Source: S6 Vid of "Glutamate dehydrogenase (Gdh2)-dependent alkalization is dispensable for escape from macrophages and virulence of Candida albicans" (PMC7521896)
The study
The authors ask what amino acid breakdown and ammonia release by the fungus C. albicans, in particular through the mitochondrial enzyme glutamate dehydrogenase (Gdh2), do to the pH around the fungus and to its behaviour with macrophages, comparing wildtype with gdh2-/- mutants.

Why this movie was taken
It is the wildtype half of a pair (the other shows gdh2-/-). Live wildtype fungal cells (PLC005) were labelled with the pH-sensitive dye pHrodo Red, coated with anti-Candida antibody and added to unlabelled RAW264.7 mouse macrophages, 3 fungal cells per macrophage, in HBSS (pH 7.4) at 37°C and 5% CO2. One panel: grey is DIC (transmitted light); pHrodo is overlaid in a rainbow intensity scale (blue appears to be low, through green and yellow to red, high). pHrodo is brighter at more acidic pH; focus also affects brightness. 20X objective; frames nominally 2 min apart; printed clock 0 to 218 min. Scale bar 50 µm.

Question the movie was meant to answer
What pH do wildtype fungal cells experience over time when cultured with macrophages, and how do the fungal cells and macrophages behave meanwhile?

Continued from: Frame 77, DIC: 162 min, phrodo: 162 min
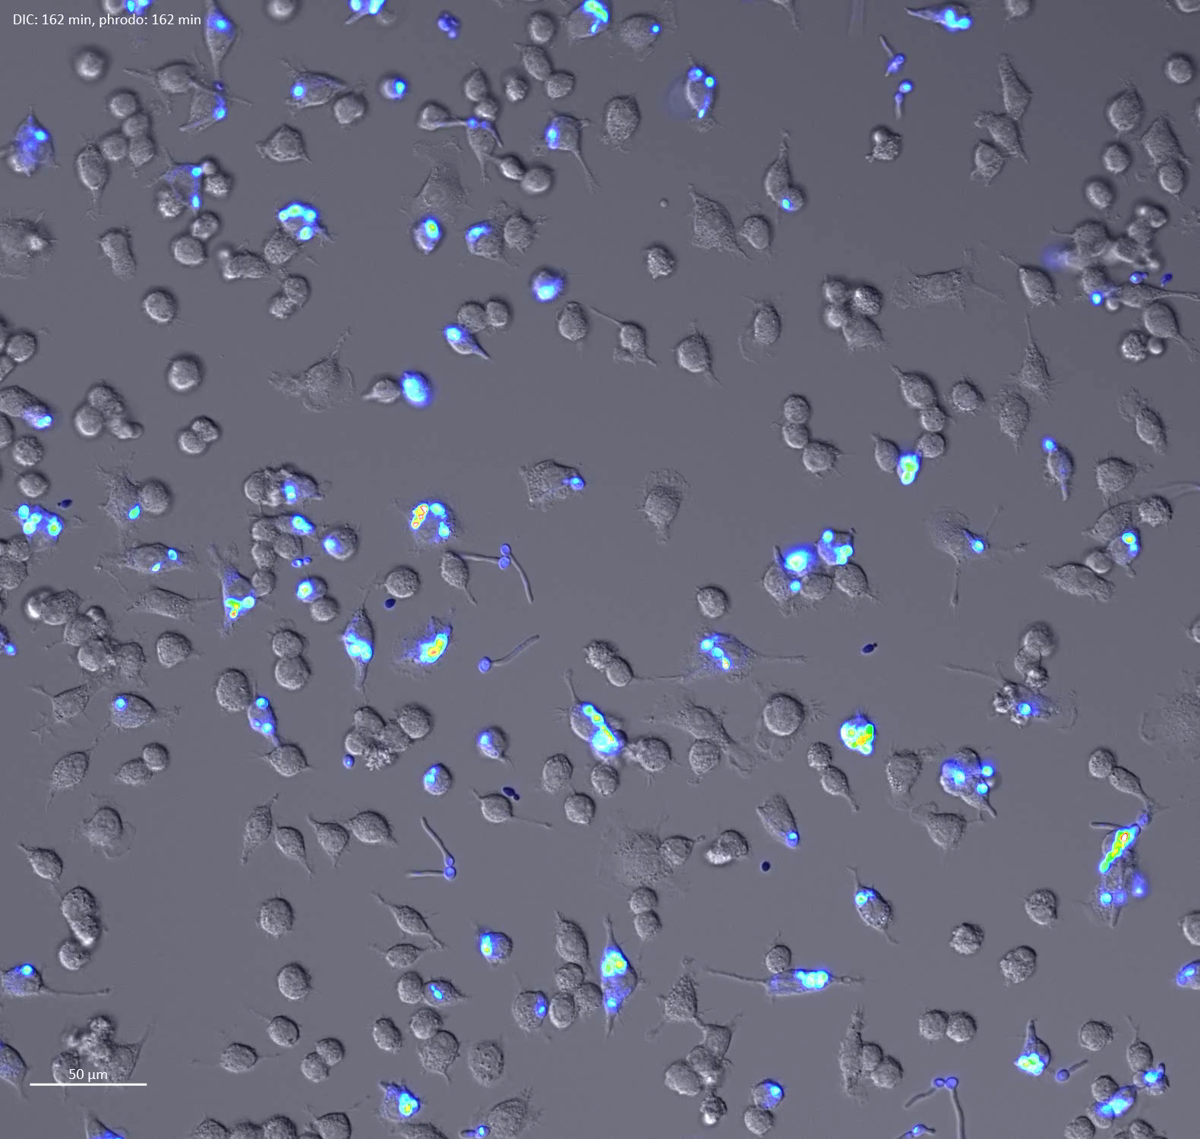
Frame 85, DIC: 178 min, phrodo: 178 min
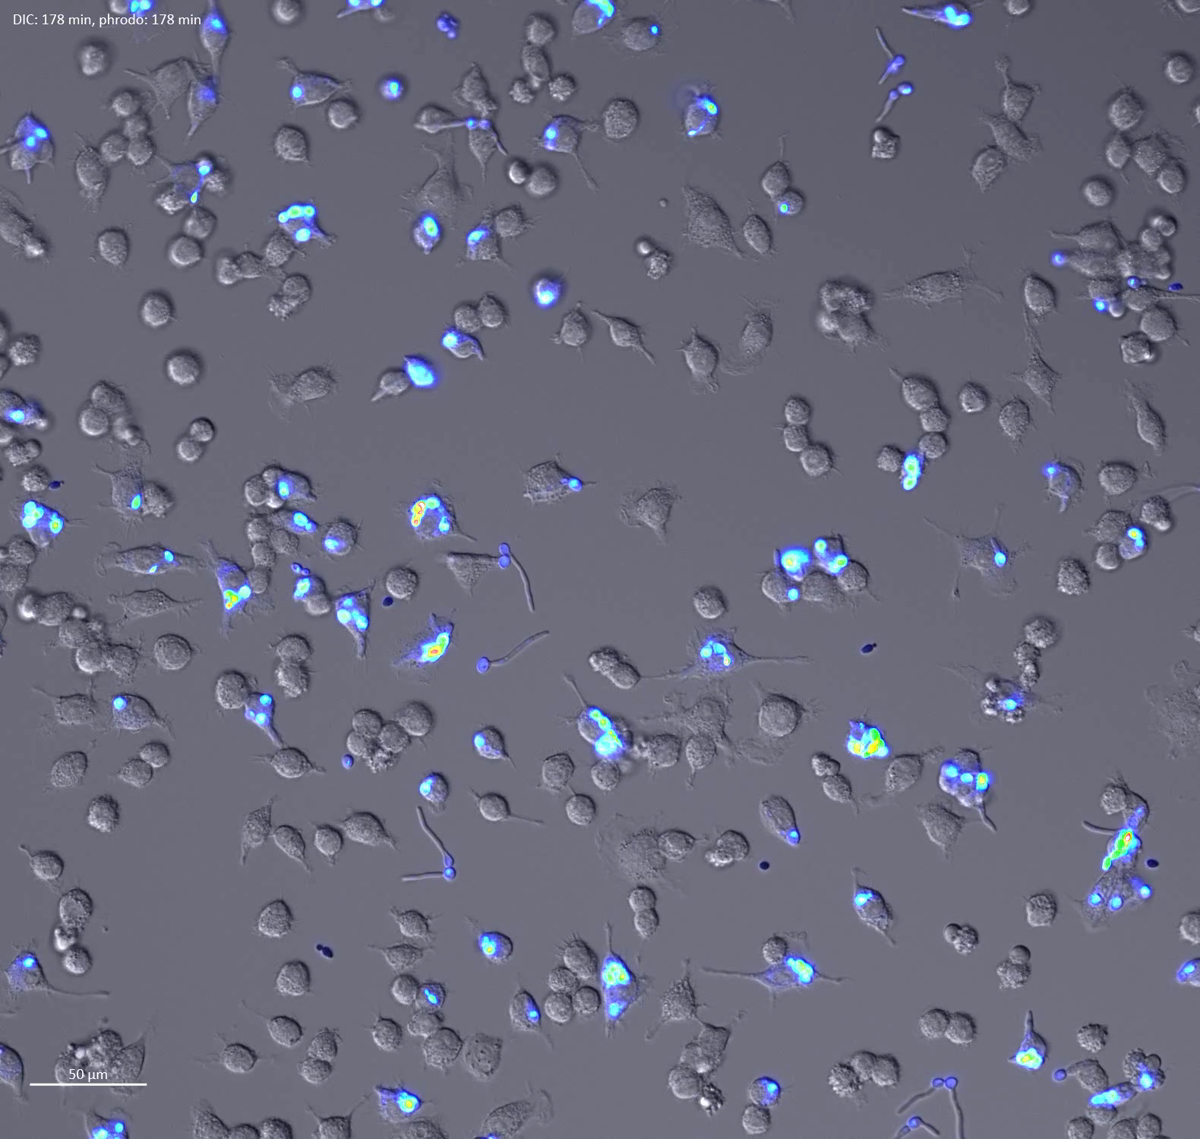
Wildtype fungi outside macrophages keep growing as hyphae in medium that remains near neutral. The tubes of the doublet right of the ring-containing macrophage and of the single yeast below it lengthen by roughly 5 µm in 16 minutes, and their mother cells stay dim. The macrophage touching one tube of the doublet spreads from a thin contact at its tip into a broad fan along it, an attempt to engulf a filament from its end; the mother cells do not brighten. Dim yeast without tubes still drift past uncaught.

Ring cargo and the bright chain at the lower-right clump stay strongly pHrodo-positive, so ammonia still shows no net neutralisation there. Beside that chain, yeast from the second macrophage come back into focus from about 170 minutes, labelled but weaker than before 98 minutes. Their loss of signal was therefore only partly a focus effect.

The diffuse signal in the blebbing macrophage above this clump is compact and bright again, favouring focus over leakage there.

More macrophages without visible fungi become rounded and knobbly, including one beside a fungus-bearing neighbour at left. Stress from nutrient-poor HBSS could contribute, so these changes cannot be attributed to hyphal piercing.

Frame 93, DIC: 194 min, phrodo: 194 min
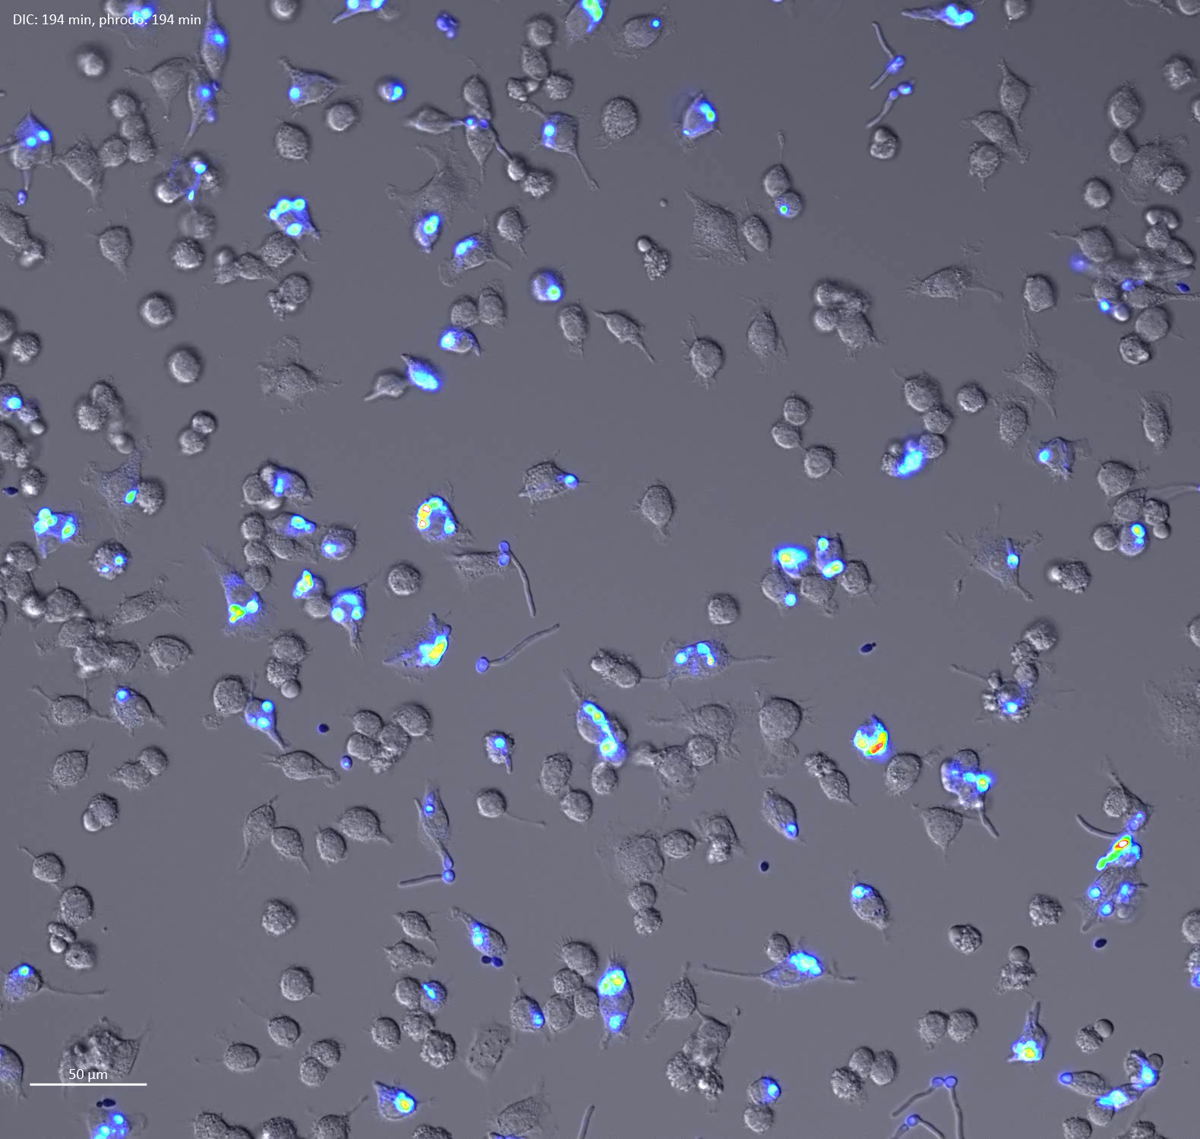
A hypha appears to break out of a macrophage whose yeast is still acidified. In a small loaded macrophage below the group left of the ring-containing macrophage, the cell turns knobbly from about 182 minutes; by 190–194 a straight, blunt tube of even width projects from it, in line with the bright yeast. The tube probably grew inside the cell, so acidity need not be lost before filamentation; in other work the switch begins within acid phagosomes (PMC6134096).

Blebbing alone is weaker evidence of fungal attack. Left of the ring macrophage, an elongated loaded cell becomes a blebbed sphere by about 188 minutes with its yeast bright and no tube visible, and fungus-free macrophages bleb too. Pyroptosis, apoptosis or starvation stress remain possible.

Other macrophages still hunt. One with a bright yeast stretches along a tube of the V-shaped filamenting pair to the mother cells, which remain dim. Another meets a very dim doublet, which stays dim beside bright older cargo.

The single free yeast's tube grows about 5 µm more. The macrophage fanned along the nearby doublet's tube advances until its edge meets the lower mother cell by about 186 minutes. The mother cells stay dim, so the phagosome has probably not sealed. Ring cargo remains bright.

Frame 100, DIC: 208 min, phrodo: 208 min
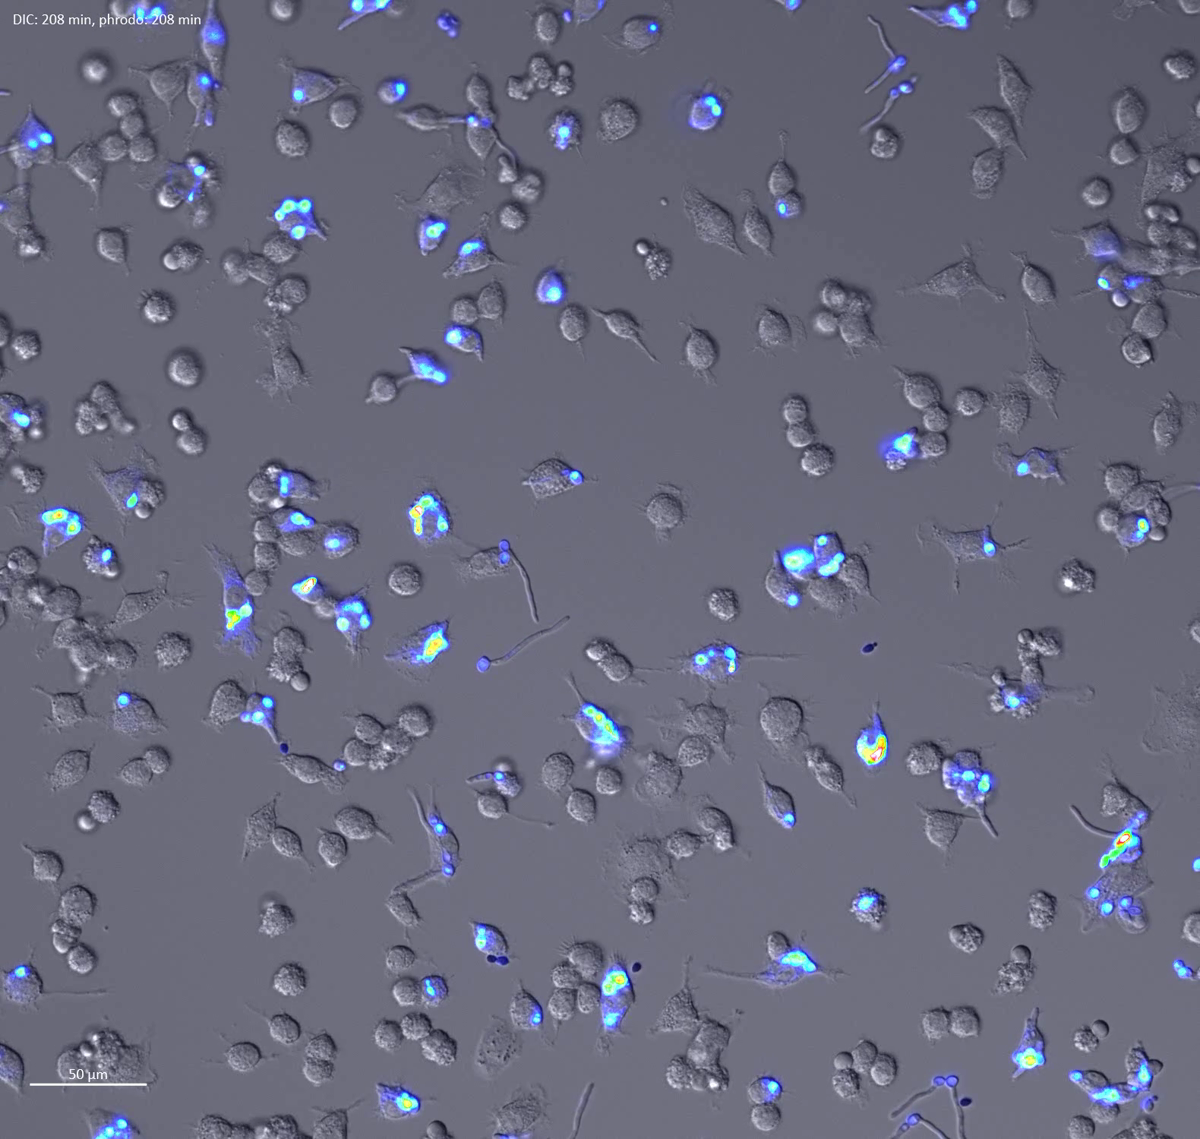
Hyphae now test both escape and capture. In the small loaded macrophage that showed a projecting tube at 194 minutes, the tube, about 14 µm long from its yeast, swings round as the cell body turns, then rests against a neighbour. The body stays knobbly and shrunken, and a smooth, clear bulge swells from it by 202–204. The yeast's signal also falls at about 202, through leakage or focus. This looks like damage from within, although no viability marker confirms death.

The macrophage that stretched along a tube of the lower-left filamenting pair now covers its upper mother cell and abuts the lower one, while that tube's tip still sticks out. A second, fungus-free macrophage reaches the tip of the other tube by 204 minutes and spreads along it by 208. The mother cells hardly brighten, consistent with an unsealed phagosome shared between two captors. Other contact continues: a protrusion reaches a very dim free yeast by about 204–208 minutes. The doublet beside bright older cargo remains dim.

Two other loaded macrophages, one in the upper centre and one below centre toward the right, become knobbly spheres by about 204 minutes with their yeast still bright.

At the lower-right clump, some yeast from the second macrophage sit in a swollen, clear body with near-free signal. Ring cargo remains strongly positive, and the single free yeast's tube adds roughly 5 µm.

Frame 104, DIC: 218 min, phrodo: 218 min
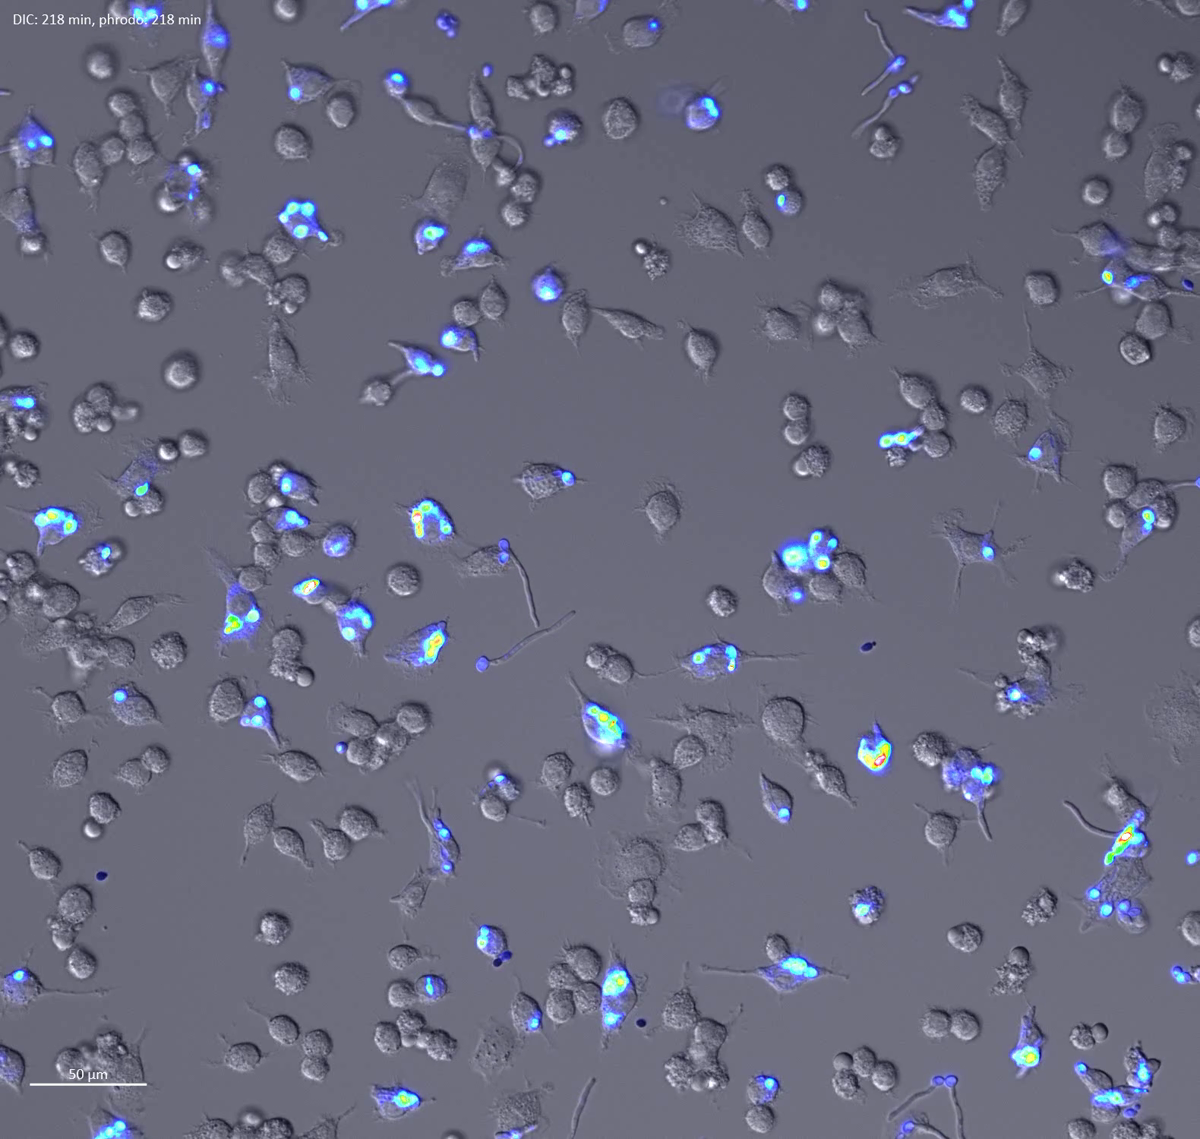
Macrophages end the movie with most of their wildtype cargo still acidified, while free fungi keep filamenting. The ring macrophage has stayed strongly pHrodo-positive since time zero, so any Gdh2-derived ammonia has produced no visible net neutralisation in these phagosomes over more than three and a half hours, although the signal gives no absolute pH. The swollen body at the lower-right clump is the exception: its yeast end near the level of free cells.

Contact is still not capture: the very dim yeast reached at about 204–208 minutes comes loose by 210–212 and drifts away. The doublet beside bright cargo also stays dim, probably unenclosed.

The single free yeast's tube is now about 42 µm long, with its mother dim. Near the lower right, the tube projecting beside the strongly positive chain lengthens slightly; its base lies at the chain's dim outer cells, so it probably grows from a fungus that is not enclosed. The tube leaving the small knobbly macrophage, whose yeast is bright, is better evidence that acidified fungi can filament.

At lower left, the second macrophage has spread over the hypha it touched and drawn up toward the mother cells, hiding the tube from view. The loaded macrophages that rounded up remain rounded, so recovery is not seen.

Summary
RAW264.7 macrophages catch opsonised wildtype yeast and enclose them in phagosomes. Proton pumping, probably by V-ATPase, then acidifies each phagosome, and pHrodo on the fungal wall brightens. At 0 min most fungi are dim and compact, but the yeast that form the ring in one macrophage include several already bright then, and they stay so to 218 min. Captured yeast often switch from dim to bright within 2–4 min, while attached but apparently unenclosed neighbours stay dim. Capture continues for the whole movie, and new dim prey can sit beside bright older cargo in one macrophage.

Free fungi follow another course. Narrow outgrowths appear at 56–60 min and are clear germ tubes by 80–86 min. The single free yeast's tube lengthens from about 9 µm at 118 min to 42 µm at 218 min, close to 0.33 µm per minute, while its mother cell stays dim. Fungi with short tubes are caught from about 76–96 min and brighten; those with long tubes, caught from 144 min, brighten slowly or hardly at all. In one macrophage a tube projects from a still bright yeast by 190–194 min.

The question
The movie answers the pH question partly. Wildtype fungi inside macrophages mostly experience a compartment clearly more acidic than the medium, in the ring macrophage for the whole movie. Free fungi remain dim at about the medium's pH. Most traceable phagosomes show no sustained loss of signal, so Gdh2-derived ammonia does not visibly neutralise them. One macrophage at the lower-right clump is an exception: its cargo weakens from about 98–102 min while in focus, as a hypha from a neighbouring chain reaches and crosses it, and some of its yeast end near the free level in a swollen body. Hyphal damage fits this better than ammonia alone, and in other work hyphal expansion ruptures the phagosome and raises its pH (PMC6134096), whereas an earlier study credits ammonia (PMC3953444). Without calibration, smaller pH shifts or a local effect at the unlabelled new wall could be missed.

The behaviour is clearer: macrophages catch and acidify prey, and free fungi form hyphae. Filamentation from an acidified yeast is likely in at least one cell. Fungal killing is suggested there but not proven. In the gdh2-/- movie the share of labelled area that is bright rises similarly (about 3 to 11%, against 5 to 11% here), which gives Gdh2 no obvious role in phagosome pH, though the displays are uncalibrated.

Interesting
Some very dim free yeast stay compact while others grow tubes, yet one such yeast brightens within about 2 min once caught (120–122 min). They may be dead, quiescent or poorly labelled. I am confident of the difference, but not of its cause. A viability dye, a second pH-insensitive wall label and tracking of individual cells would test this.

Long tubes may hinder closure of the phagosome. One macrophage spreads along a tube of the doublet until it meets the mother cell, and two macrophages share the lower-left pair, but the mother cells stay dim (178–218 min). My confidence is moderate. Labelling actin and the macrophage membrane, with a dye that reaches only exposed fungal wall, would show whether closure stalls and whether partly enclosed prey can acidify.

Macrophages without visible fungi also become knobbly, while the one with a projecting tube shrinks and forms a clear bulge (194–218 min). Stress in HBSS, division or secreted signals could explain the first; growth from within may explain the second. I am confident that visible prey is not required for blebbing, but the causes are open. Macrophages alone in HBSS or full medium, with propidium iodide and caspase reporters, would separate these.

